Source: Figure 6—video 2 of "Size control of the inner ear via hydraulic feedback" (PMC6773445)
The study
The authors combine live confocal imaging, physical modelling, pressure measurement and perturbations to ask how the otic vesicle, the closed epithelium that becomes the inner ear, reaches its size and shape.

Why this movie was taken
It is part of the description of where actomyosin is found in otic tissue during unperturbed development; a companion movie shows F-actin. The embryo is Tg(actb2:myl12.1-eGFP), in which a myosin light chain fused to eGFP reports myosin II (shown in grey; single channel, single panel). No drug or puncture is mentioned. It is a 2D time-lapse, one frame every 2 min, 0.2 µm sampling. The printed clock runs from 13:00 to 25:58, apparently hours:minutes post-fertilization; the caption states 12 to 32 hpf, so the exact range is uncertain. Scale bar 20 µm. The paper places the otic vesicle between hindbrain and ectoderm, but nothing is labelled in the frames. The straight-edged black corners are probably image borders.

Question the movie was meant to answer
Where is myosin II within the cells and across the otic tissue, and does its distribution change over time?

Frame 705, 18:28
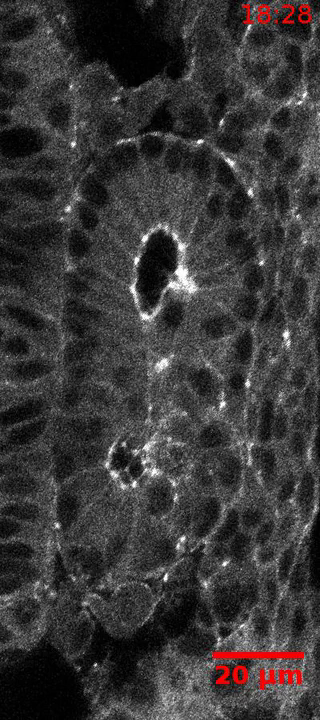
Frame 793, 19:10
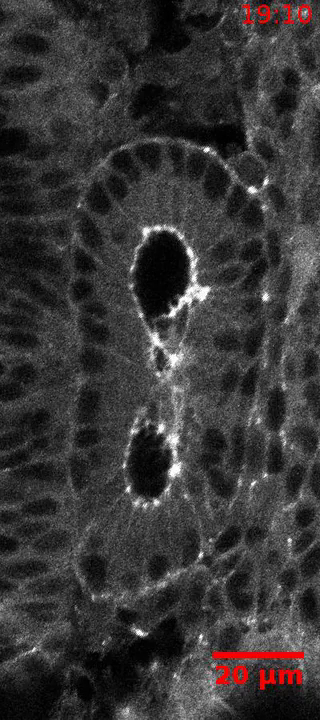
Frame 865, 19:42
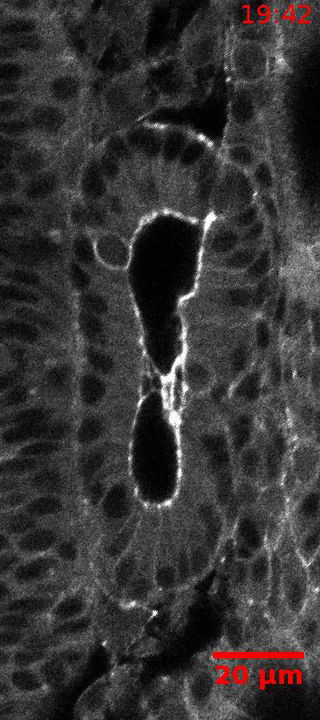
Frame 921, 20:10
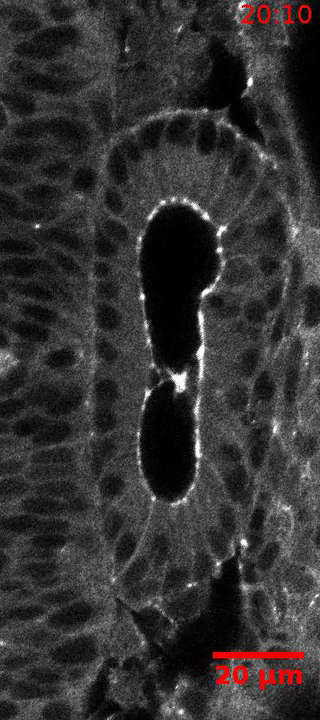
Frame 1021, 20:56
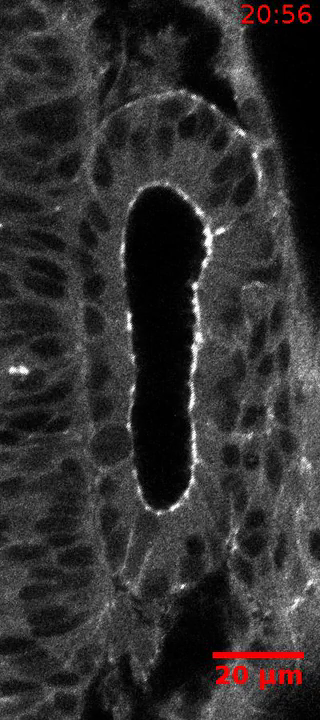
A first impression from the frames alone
The last wall between the lumens detaches on one side, condenses myosin II, then breaks abruptly. Frames show: a myosin-framed mesh with a small pocket at 19:40-20:02, a dense clump with a gap on the ectodermal side at 20:10, and a small clump on fine strands at 20:24. By the notes it is gone at 20:26 while neighbouring nuclei hardly move. Inference: apical contacts are lost from the ectodermal side first, the remaining load falls on a few hindbrain-side contacts, and these snap or retract. This would make fusion of two pressurized lumens a mechanical failure event with a preferred side, rather than a gradual unzipping. It could also be passive parting under pressure, with myosin only marking crowded junctions.

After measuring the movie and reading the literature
Apparent one-sided ear-wall detachment coincides with slice change
In one zebrafish inner-ear movie, the last bridge between two fluid cavities seems to let go on one side, clump and snap, but the letting-go and clumping appear exactly when the whole picture jumps, probably to another depth, and only its final disappearance is seen in a steady view.

What cannot be tested comes first: there is no z-stack, no cut of the bridge and no pressure or myosin perturbation of this fusion, and this movie holds one event in one embryo.

The zebrafish ear cavity here begins as an anterior and a posterior lumen that later join. The first reader proposed that the last wall detaches on its ectodermal side, gathers myosin II, and then snaps from a few hindbrain-side contacts. The described pictures exist, but they do not form one continuous sequence.

Up to 20:06 the partition has a fine mesh on the hindbrain side and a thick myosin-bright frame round a pocket on the ectodermal side. At 20:08 it is a compact clump with a dim ectodermal gap. In that one step the whole field changes: image correlation is 0.69, where 30 nearby steps never fall below 0.90, and lumen section area rises 18.9%. The detector ranks it third, behind two obvious jumps elsewhere in the movie. The likely cause is a different optical section, since stacks were recorded every 2 min; the paper does not say so, and a sudden embryo movement would mislead in the same way.

In the steady run that follows, the clump shrinks and dims, and the gap is at first filled with haze that slowly clears. Some findings go against a pure artefact. Bridge signal was already declining before the jump, and the hindbrain strands outlast it in all nine images. The final loss between 20:24 and 20:26 is also not a jump of this kind: correlation is 0.900, just under the range of ordinary steps.

No sign of load was found. Wall movement at the attachment during the loss ranks 14th of 21 steps on the hindbrain side and 12th on the other. The test could see about 0.4 µm, so smaller or faster recoil is not excluded. Passive parting during inflation, or departure of the last piece from the section, fit equally.

In neither of two testable movies does the ectodermal side part first. The dense meshwork stays with the ectodermal wall, and in the F-actin movie a thin septum reaching the hindbrain wall is the last to clear. These are single planes read by eye. A third movie had already one lumen.

Fig. 6F of the source prints the two-lumen and single-lumen stages without discussing how they join. The figure supplements opened add nothing on fusion. What is left is one rapid final loss, with its cause unknown, and no evidence for mechanical failure on a preferred side.

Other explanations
These concern what caused the final loss at 20:24-20:26 and sum to 100%; the 85% above concerns only the earlier step.
1. Passive parting as lumens inflate, myosin only marking crowded apical junctions, 45%. For: lumens widen (22.8 to 54.8 px at far rows) while bridge signal falls. Untested: pressure was reported as undetectable at 24 hpf, so driving load is unknown.
2. The last piece leaves the section while still attached elsewhere, or the lumens were already connected at another depth, 35%. For: gradual clearing of haze; the lumen extends well in depth in another embryo at 20 hpf. Against: nuclei keep position across the break.
3. Mechanical failure of a loaded, hindbrain-tethered bridge, 10%. For: loss within 2 min, strands on the hindbrain side. Against: no recoil of either wall at this resolution, myosin falls instead of concentrating, 0 of 2 other movies show the preferred side. Recoil shorter than 2 min or below about 0.4 µm would be missed.
4. Active remodelling or a dividing cell vacating the bridge, 10%. Against: no rounded cell in the bridge at the break.

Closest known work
Nearest paper opened: the source, PMC6773445. Same: the two-lumen stage with myosin bridge is printed in Fig. 6F. Left as new: only the timing of the bridge's final in-plane loss (1 event), not described there.
PMC10903447 (passages opened): review of lumen pressure versus wall mechanics, citing the otic vesicle as pressurised; nothing found on otic lumen fusion.
PMC7595698 (opened by keyword): multiple lumens in MDCK knock-out cysts; no bridge breakage found.
PMC10656516 and PMC8445475 (not opened, abstract openings only): microlumens at contacts evolve into one lumen under pressure; a similar general theme.
Hoijman et al. 2015 is cited by the source but was not returned by search, so unread. Zebrafish gut lumen fusion is a recalled lead, not tested.

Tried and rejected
Myosin condensation before the break: clump shrinks and dims, with one rise right after the jump. Plane jump at the break: not supported, although one-step correlation is marginally low. Wall recoil: not found; test can see about 0.4 µm, not less. Sudden area gain at the break: +4.1%, within the range of other steps and including the bridge's own area. Duplicated frames: 390 distinct images, repeats removed. Jump detector checked on the visible jumps at 18:28 and 22:02, ranked first and second. Consistent side: 0 of 2 testable movies; a third had no partition.

